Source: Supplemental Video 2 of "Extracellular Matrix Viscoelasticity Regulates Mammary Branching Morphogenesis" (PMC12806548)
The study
The authors embed spheroids of MCF10A human mammary epithelial cells in 3D alginate-collagen I gels. The gels have similar stiffness (about 200 Pa) but differ in how quickly they relax stress after being deformed. The authors compare spheroid shape, the surrounding collagen and the movement of the matrix between gels.

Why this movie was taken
It is the slow-relaxing example (stress relaxation half-time about 1200 s); a companion movie shows a fast-relaxing gel (about 100 s). No drug or osmotic treatment is mentioned. Single panel: brightfield (grey) merged with the bead channel (green). The beads are 0.2 µm dark red fluorescent microspheres, shown in green, mixed into the gel to mark matrix displacement; no cell label is described. Imaging began 48 h after encapsulation, one frame every 10 min, with a 10x objective at 37°C. The printed clock runs from 0 to about 17 h 40 min. No scale bar is given.

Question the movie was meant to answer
How do the shape of the spheroid and the positions of the surrounding beads change over time, and if beads move, where and in which direction relative to the spheroid?

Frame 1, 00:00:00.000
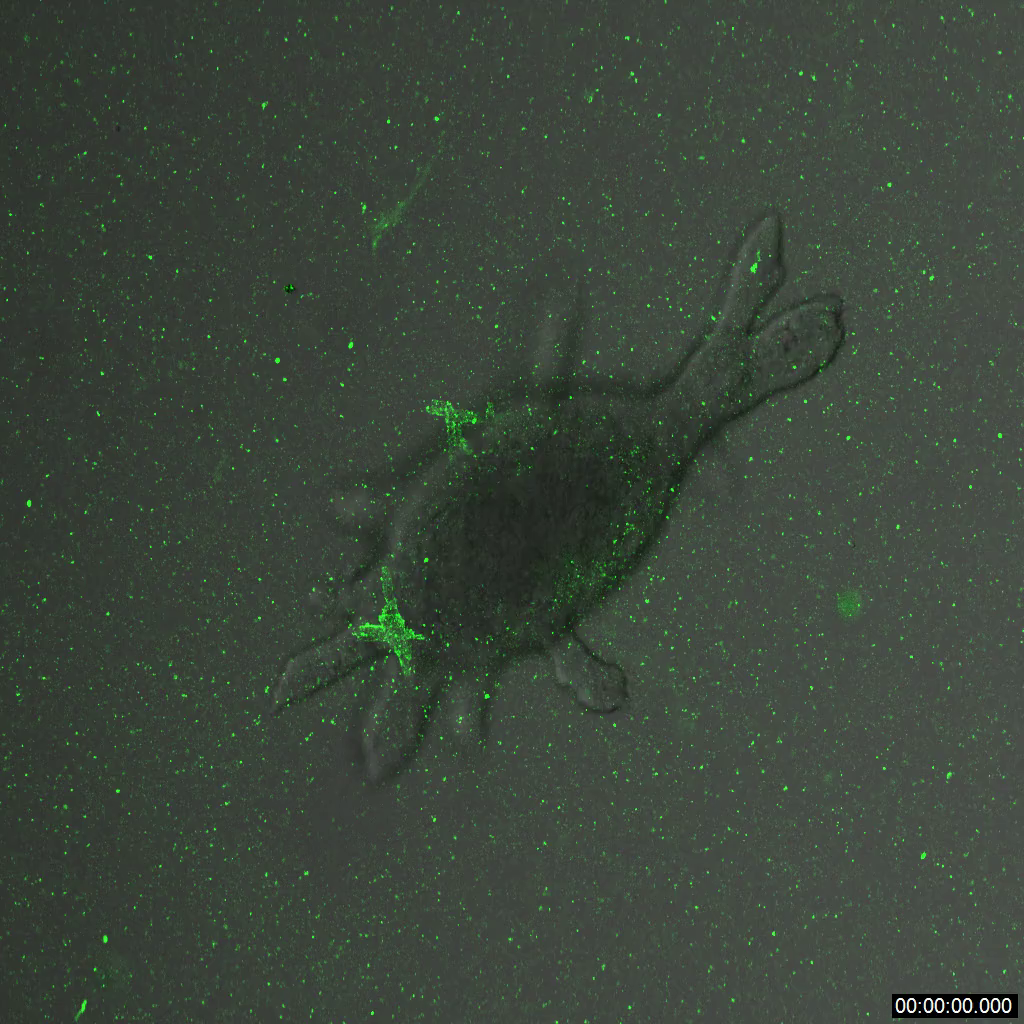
The spheroid is a cohesive mass of MCF10A epithelial cells, held together by cadherin junctions and embedded in an alginate-collagen I network. In other work, such cells grip collagen through integrins and pull on it with actomyosin, while growth and advancing protrusions push outward. Mammalian cells lack enzymes to degrade alginate, so making room probably depends largely on deforming the gel until its bonds rearrange. Here stress halves in about 20 min, or two frames: slow beside the companion gel, but short against a 17 h movie, so sustained forces could still remodel this matrix. Bead displacement will show whether the matrix is pulled inward, pushed outward or dragged sideways.

After 48 h the spheroid has already broken its round symmetry. Its thick, optically dense body is elongated and tapers into a forked branch at one end, with several blunt or pointed arms at the other and a rounded bud on one flank. The arms' width and smooth outlines suggest collective outgrowth, though cell borders are unresolved. Beads are scattered through the gel but concentrated in two branched patches at the spheroid's edge, and more loosely over one flank. The patches may be beads stuck to cell surfaces or trapped in compacted matrix; one frame cannot tell these apart or reveal force direction.

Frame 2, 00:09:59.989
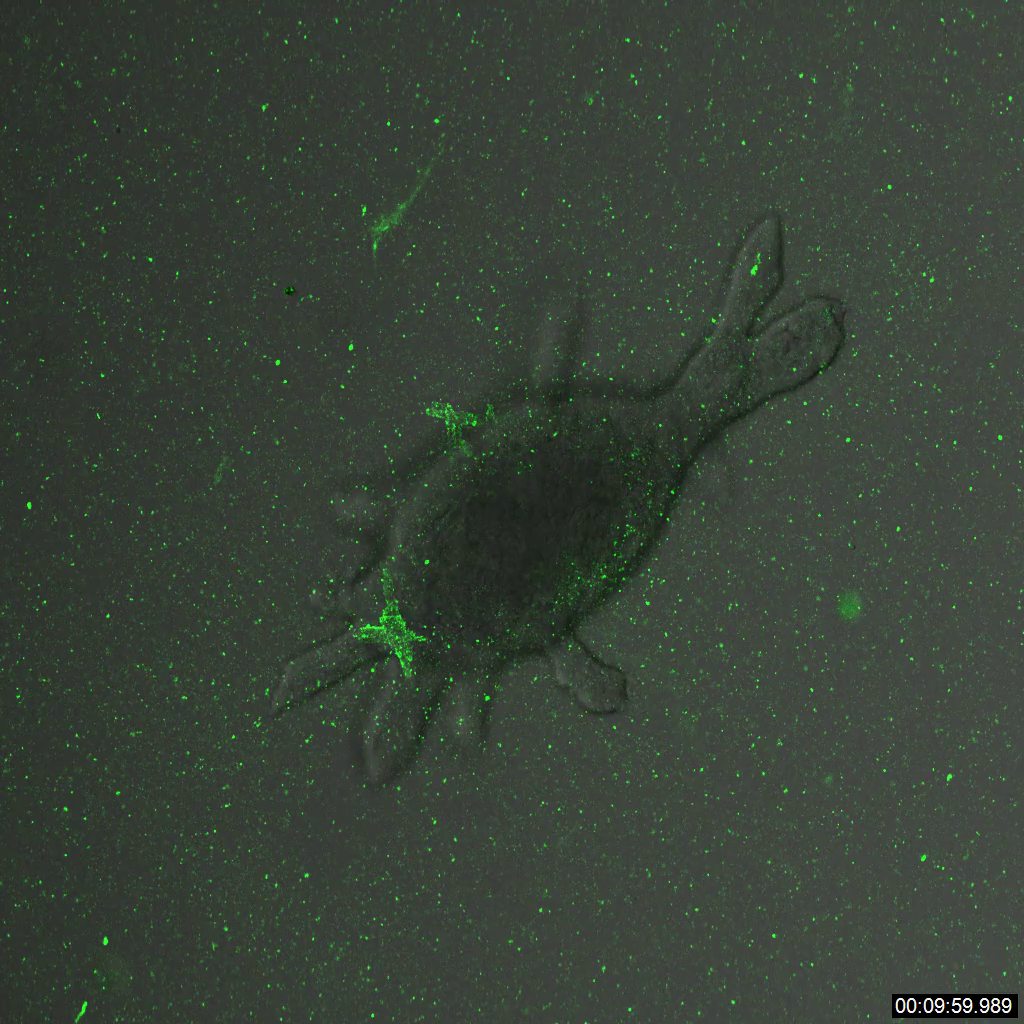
The spheroid and its matrix stay essentially in place over these 10 minutes. The forked branch, the opposite arms and the flank bud keep their outlines, and both bead-rich patches keep their branched shapes. Beads near the spheroid and beads far out in the gel share the same tiny shift, which points to stage drift rather than cell traction, since pulling or pushing should be strongest close to the cells and fade with distance. A faint bead streak away from the spheroid looks sharper, probably from a small focus change.

This stillness does not mean the cells are slack. Steady actomyosin tension balanced by the gel would leave beads just as stationary, and ten minutes is only half the gel's relaxation half-time. Collective epithelial outgrowth typically takes hours, so any net advance here would probably be too small to see at this magnification.

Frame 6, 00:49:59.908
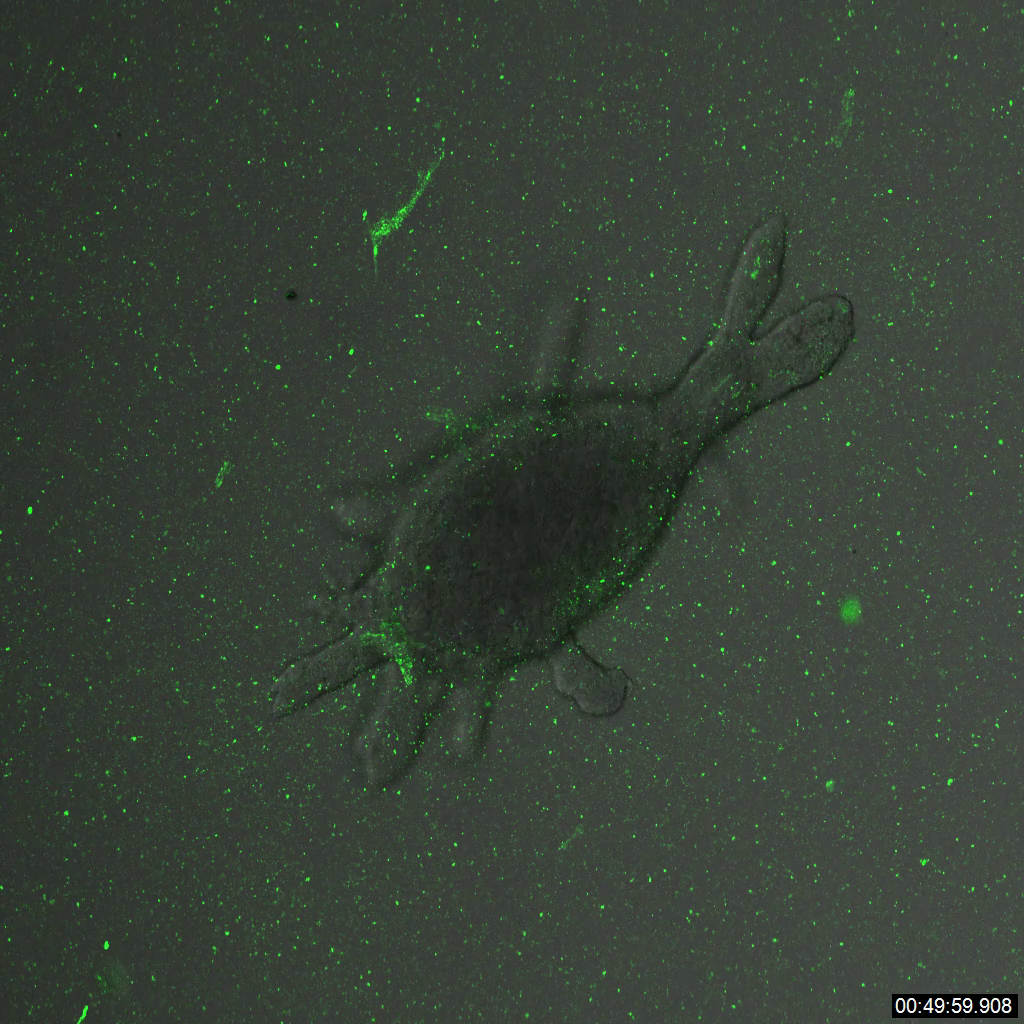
The forked branch is probably starting to lengthen, while the rest of the spheroid holds its shape. Its broader prong advances a little with each frame, and the narrower one perhaps slightly, against gel beads that share only a small common drift. The opposite arms and flank bud barely change. Such local advance suggests that cells in this branch are migrating, rearranging or swelling against the gel, rather than the whole spheroid expanding. About two relaxation half-times have passed, so part of any sustained stress could already have dissipated. Still, no clear inward or outward bead displacement is visible beside the branch, and the focal shift could exaggerate the advance.

That shift probably explains why the bead-rich patches at the spheroid edge fade while streaks away from it sharpen, so the fading is not evidence of matrix dispersal. Those remote streaks show that beads can concentrate without spheroid contact, weakening compaction by the spheroid as the only explanation for the patches.

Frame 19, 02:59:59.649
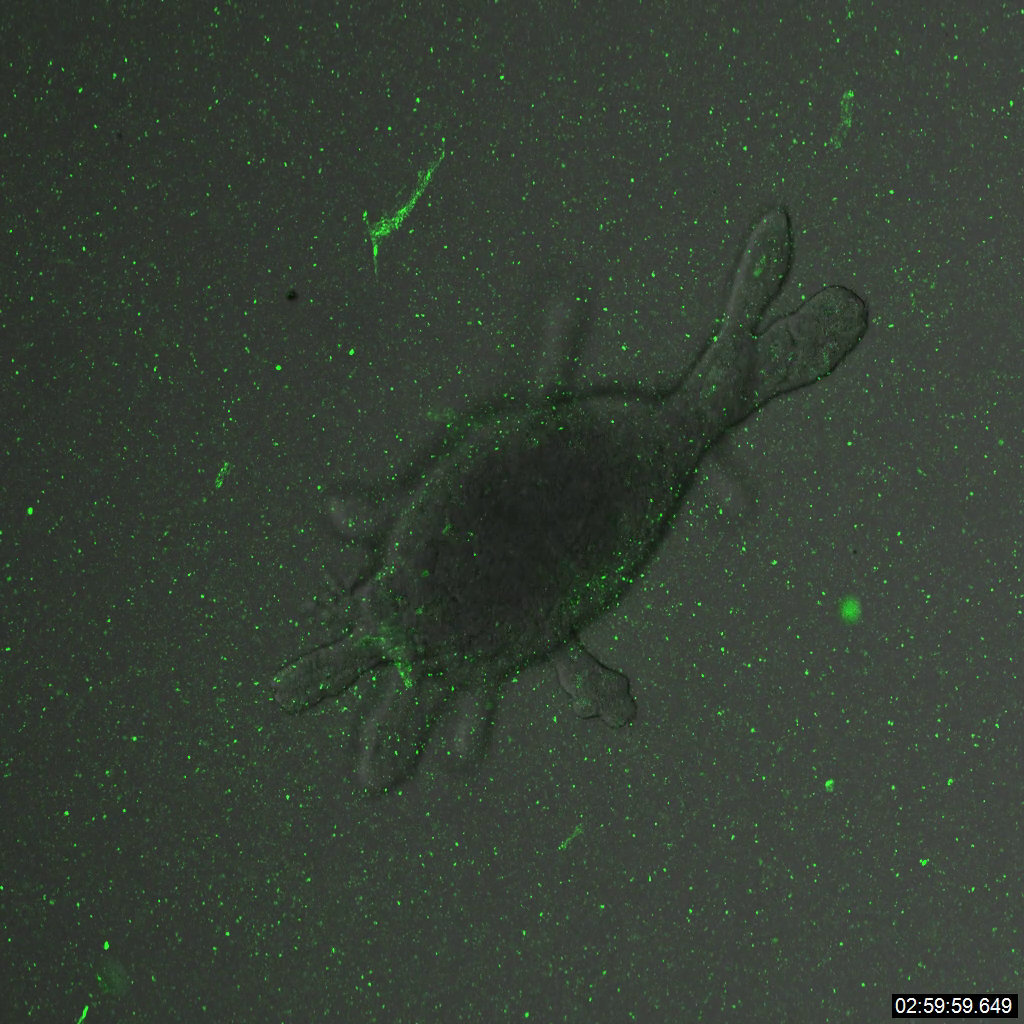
The spheroid is extending individual branches into the gel, and its first faint grip on the matrix is becoming measurable. Both prongs of the fork lengthen gradually, the broader one more and with a swollen, rounded tip, while the cleft between them barely moves. The flank bud also elongates away from the body and becomes pinched and lobed. Distant beads hold their positions, so stage drift cannot explain this, and steady advance over two hours makes the earlier focal-shift explanation less likely.

Cells are probably feeding into these branches by migrating or rearranging together, although division and swelling could also contribute. The body's lighter, more textured end might mean that cells are redistributing, but focus could do the same.

Relative to distant beads, those ahead of the narrower prong and the bud have crept toward the tips, by only about 2% of a prong's width, while those beside the fork's base move outward along the branch. The shifts are near the limit of detection. They fit cells that pull on the matrix in front while the branch drags or pushes the gel beside it; in collagen, human mammary organoids likewise draw beads toward their branch tips (PMC8115695). More than six relaxation half-times have passed, so slow yielding is likely.

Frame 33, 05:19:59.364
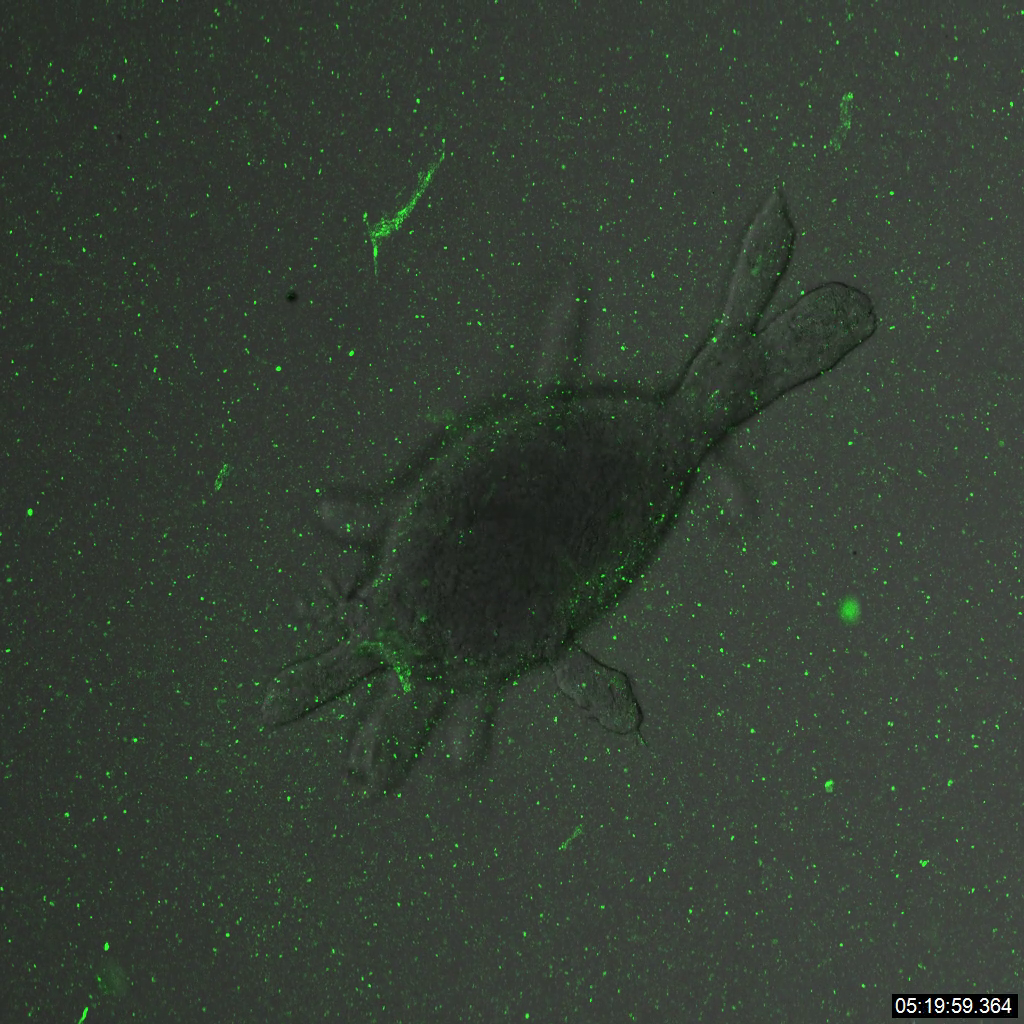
The branches are still extending, and two tips change from blunt lobes to pointed, probably exploratory leading edges. The flank bud puts out a thin spike early, faint by about 3:30 and clear by 4:10, then lengthens behind it and loses much of its lobing; beads come to lie along the spike. The fork's narrower prong follows, turning from a rounded end into a point by about 4:40, and now advances more than the broader one, reversing their earlier order. Arms at the opposite end also reach slightly farther. Leading cells may be extending actin-rich protrusions and gripping collagen, with followers filling in behind, though no cell borders are visible to confirm this.

The body's formerly lighter end darkens early in the interval, so cells may be shifting within the mass, although a focus change remains possible.

Beads ahead of the narrower prong and the bud continue to creep inward, now by a few percent of a prong's width in total, while those beside the body's flank begin to slide toward the arms and the dense patch at the arms' base shifts the same way. The pointed tips therefore probably pull on the gel as they enter it, but weakly or slowly. Some beads over the body and bud also change position or brightness, possibly because moving cells carry them.

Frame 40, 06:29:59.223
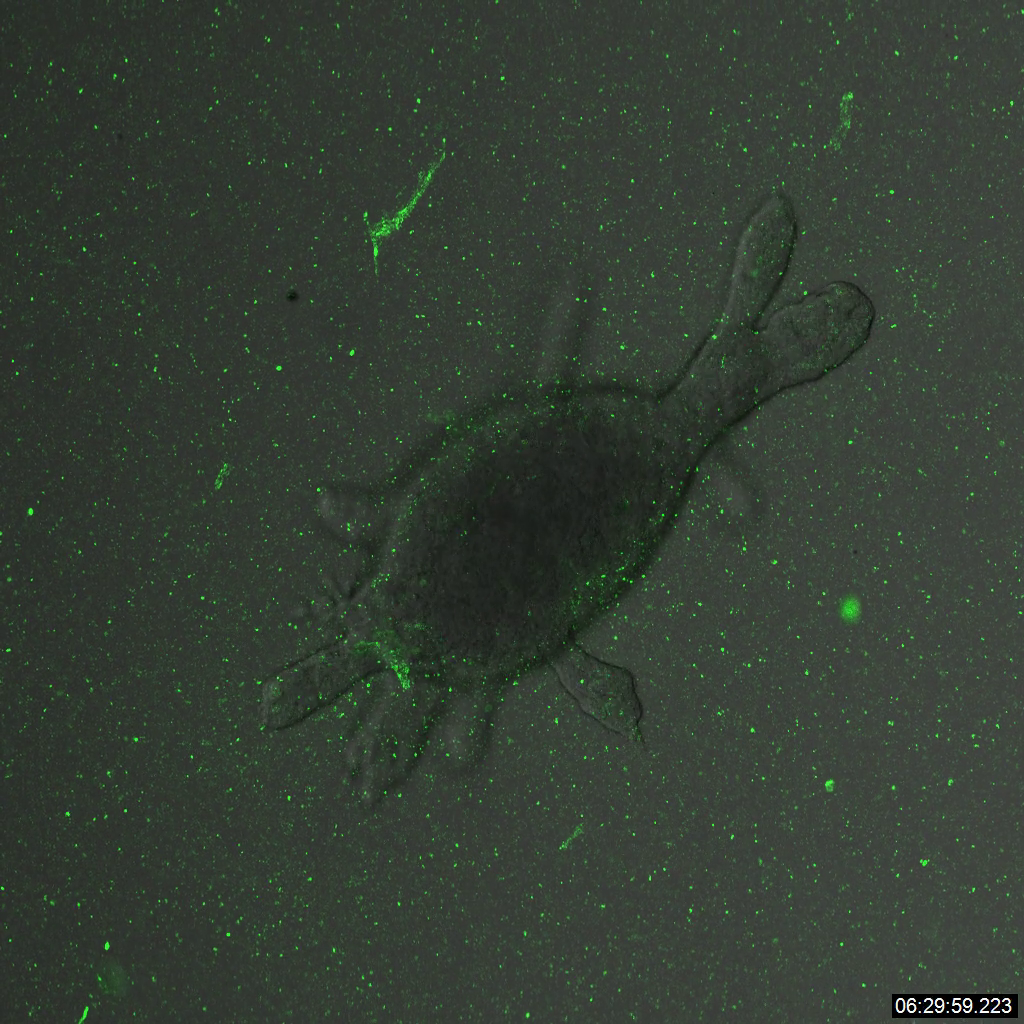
The branches have mostly paused, and their tips are remodelling rather than advancing together. The fork's narrower prong loses most of its point, rounds off and perhaps draws back slightly, while the broader prong gains almost no length, although its neck looks slimmer. The flank bud does the opposite: its blunt end tapers into the thin spike, which reaches a little farther into the gel. This mix fits leading cells that extend and withdraw actin-rich protrusions independently, probing collagen and gaining ground only where adhesions hold.

Beads ahead of the fork and bud add less than half a percent to one percent of a prong's width to their inward creep, barely above measurement noise. They do not spring back when the prong's point rounds off, as expected if the gel had already relaxed the stress of that small pull, or if other cells still hold it. Near the opposite arms, the dense bead patch becomes broader and more diffuse along the spheroid edge while distant beads stay put. Moving cells may be redistributing attached beads, but a small focus change could also spread the signal.

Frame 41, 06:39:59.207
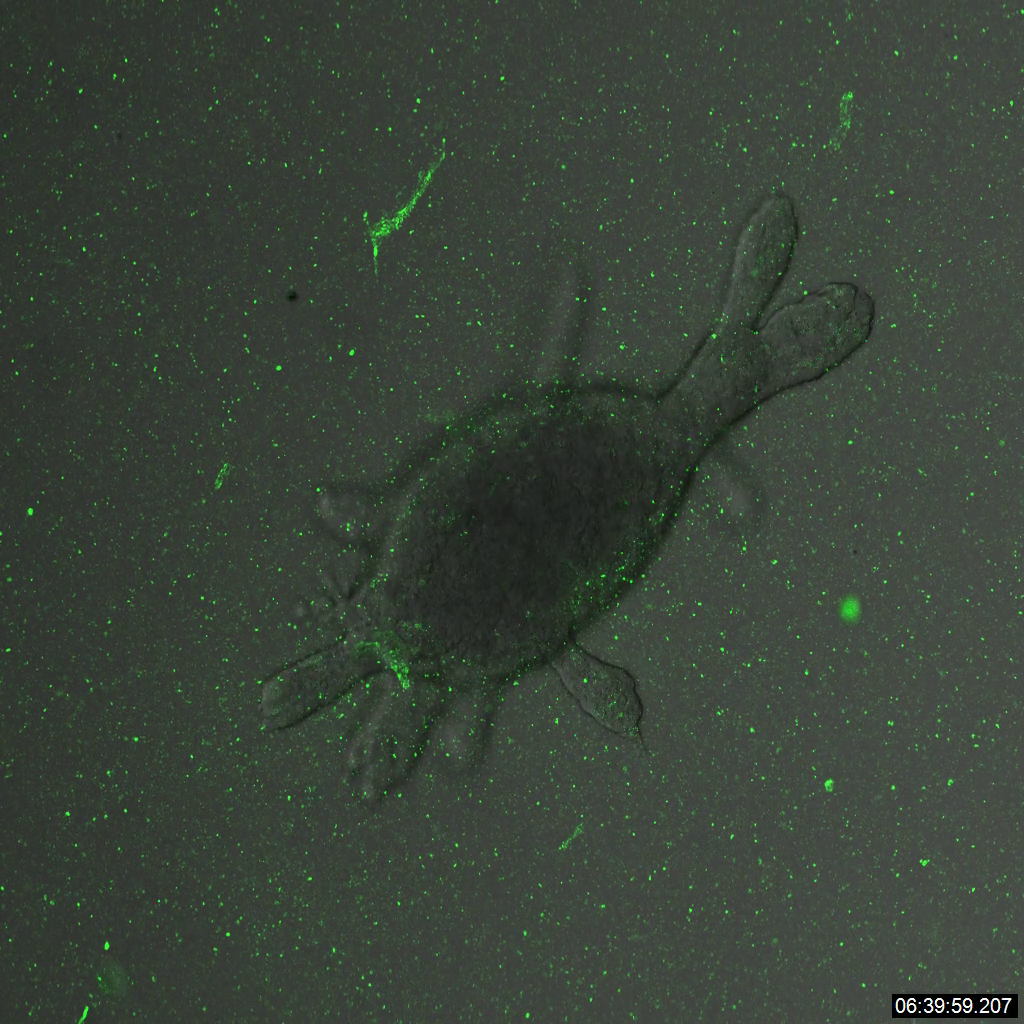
The spheroid holds its overall shape over these 10 minutes, continuing the pause in branch advance. Both fork prongs and the opposite arms stay within a hair of their earlier outlines. The one plausible local change is at the flank bud, where the end looks slightly rounder and the spike stands out as a thinner, cleaner thread without reaching clearly farther. A leading cell may be keeping a slender protrusion anchored in the collagen while its body rounds up behind it, but the whole field brightens by about a tenth at this frame, and that step in illumination could account for much of the difference.

Beads around the bud and fork shift by no more than a trace, and the dense patch near the arms neither spreads nor tightens further. Only half a relaxation half-time passes, too little for the slow inward creep at the tips to show. The absence of recoil suggests that whatever tension the cells hold has not been suddenly released.

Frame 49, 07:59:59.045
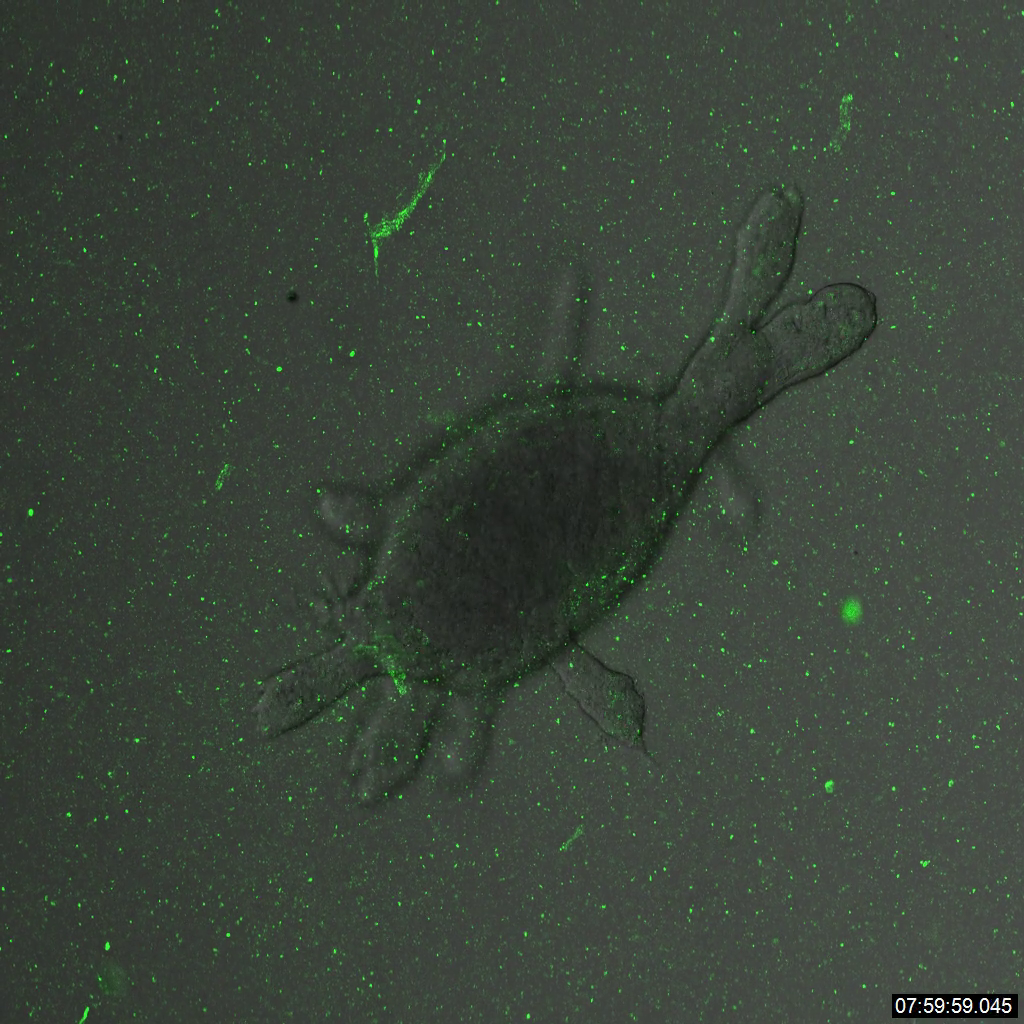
The branches have resumed a slow, uneven advance after their pause, and different tips are leading. The fork's narrower prong regains a little length as its rounded end broadens and becomes slightly notched, while the broader prong stays nearly level with its earlier position. The flank bud turns more angular and tapers into its spike, which now reaches slightly farther into the gel. One opposite arm also gains a little. Probably cells at each tip are renewing actin-rich protrusions and adhesions independently, so pausing and rounding did not mean permanent retraction.

The dense bead patch near the arms keeps its form but its end shifts outward, more than distant beads drift. Beads along the opposite flank of the body also rearrange. Both fit beads carried by moving surface cells or pushed by the body, though focus could contribute.

As outgrowth resumes, gel beads ahead of the bud and the narrower prong again move toward the tips, by about 2% of a prong's width in 80 minutes, faster than before the pause. Pulling and advance therefore rise together here, consistent with leading cells that haul on collagen as they move into it. The step is small, and four relaxation half-times would let the gel yield to it.

